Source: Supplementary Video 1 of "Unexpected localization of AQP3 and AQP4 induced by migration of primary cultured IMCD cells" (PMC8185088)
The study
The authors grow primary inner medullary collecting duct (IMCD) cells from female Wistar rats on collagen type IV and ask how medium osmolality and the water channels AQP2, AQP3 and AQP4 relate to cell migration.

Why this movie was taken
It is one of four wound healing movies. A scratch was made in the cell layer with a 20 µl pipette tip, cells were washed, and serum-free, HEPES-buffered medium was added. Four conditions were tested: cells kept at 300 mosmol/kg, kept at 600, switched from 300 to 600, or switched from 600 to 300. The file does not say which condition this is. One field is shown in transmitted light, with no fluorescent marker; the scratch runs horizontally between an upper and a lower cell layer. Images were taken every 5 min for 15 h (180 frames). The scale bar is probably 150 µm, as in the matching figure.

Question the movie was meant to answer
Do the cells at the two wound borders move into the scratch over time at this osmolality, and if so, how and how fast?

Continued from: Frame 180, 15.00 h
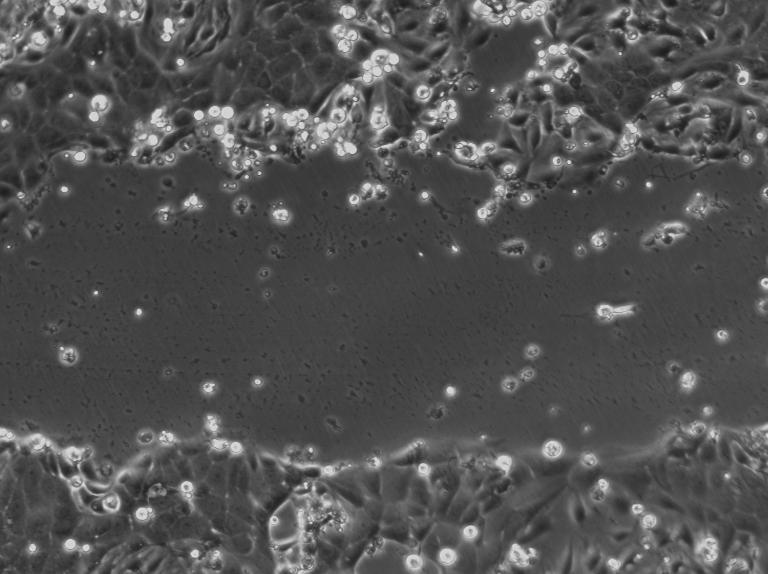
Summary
These collecting duct cells form a junctioned epithelium in which actomyosin pulls against adhesion to collagen IV. Over 15 h, shedding and local retraction outweighed slight spreading. Cells behind the upper border pulled apart within 5 min and exposed a patch about 100 µm wide. A second opened by 1.93 h, neighbouring cells drew into strands by 4 h and separate spheres by 5.3 h, and the two patches joined into one channel open to the scratch at about 5.9 h. The lower layer stayed more coherent and its border crept forward, mostly in the first three to four hours, but cells there also rounded up at about 5.9 h, and a smooth rimmed area, perhaps a fluid-filled dome, changed shape throughout. Right of the channel, flat cells of the upper border spread about 40 µm between roughly 6 and 11 h. From about 12 h, cells at the left-centre of that border became slender and parallel, probably under tension, while others rounded up. Loose cells mostly drifted passively. Packed polygonal cells persisted in both layers, so the culture did not die wholesale. Serum withdrawal, scratch damage or osmolality could explain this balance.

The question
The cells did not close the wound. If the bar is 150 µm, the gap was about 550–600 µm wide at the start and still well over 500 µm across most of the field at the end. Much of the lower border advanced 20–50 µm, at up to about 10–20 µm/h in the first hour and then only a few µm/h or less. One part of the upper border advanced about 40 µm at roughly 8 µm/h; the rest made no consistent advance. Measured the same way, the cell-free area shrank by about 13% here but by roughly 20%, 30% and 60% in the paper's three companion movies, where both borders moved in together. Closure in this field is therefore the weakest of the four, and the debris and tearing here make damage a likely contributor. Because the files do not state the conditions, this still allows no conclusion about osmolality or aquaporins.

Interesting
1. The smooth area in the lower layer fluctuates, and a second round-edged space is present by about 11 h. These may be domes: in other epithelia, apical-to-basal ion and water transport lifts domes, which slowly swell and shrink (PMC10690596). Tears remain possible. Confidence: moderate to low. Confocal z-stacks, then ouabain or aquaporin knockdown, would test this.

2. The upper layer tears and sheds cells for hours beyond the initial injury, suggesting that contraction exceeds adhesion. Confidence: moderate for tension, low for its cause. Traction microscopy, blebbistatin and focal adhesion staining could test this; caspase and membrane-integrity markers would identify dying cells.

3. Isolated cells in the scratch protrude and elongate although the sheets barely advance: a clump toward the right puts out fine processes by about 5 h, reaching about 60 µm by 7.9 h, and is elongated by about 10 h; another near the upper border elongates by 11.73 h and flattens further by 14.41 h. The substrate may still support adhesion, with coordinated protrusion limiting closure. Confidence: moderate for protrusion, low for the cause, since damaged cells can also deform. Residual collagen IV staining, live actin imaging and reseeding fresh cells into scratches would help.

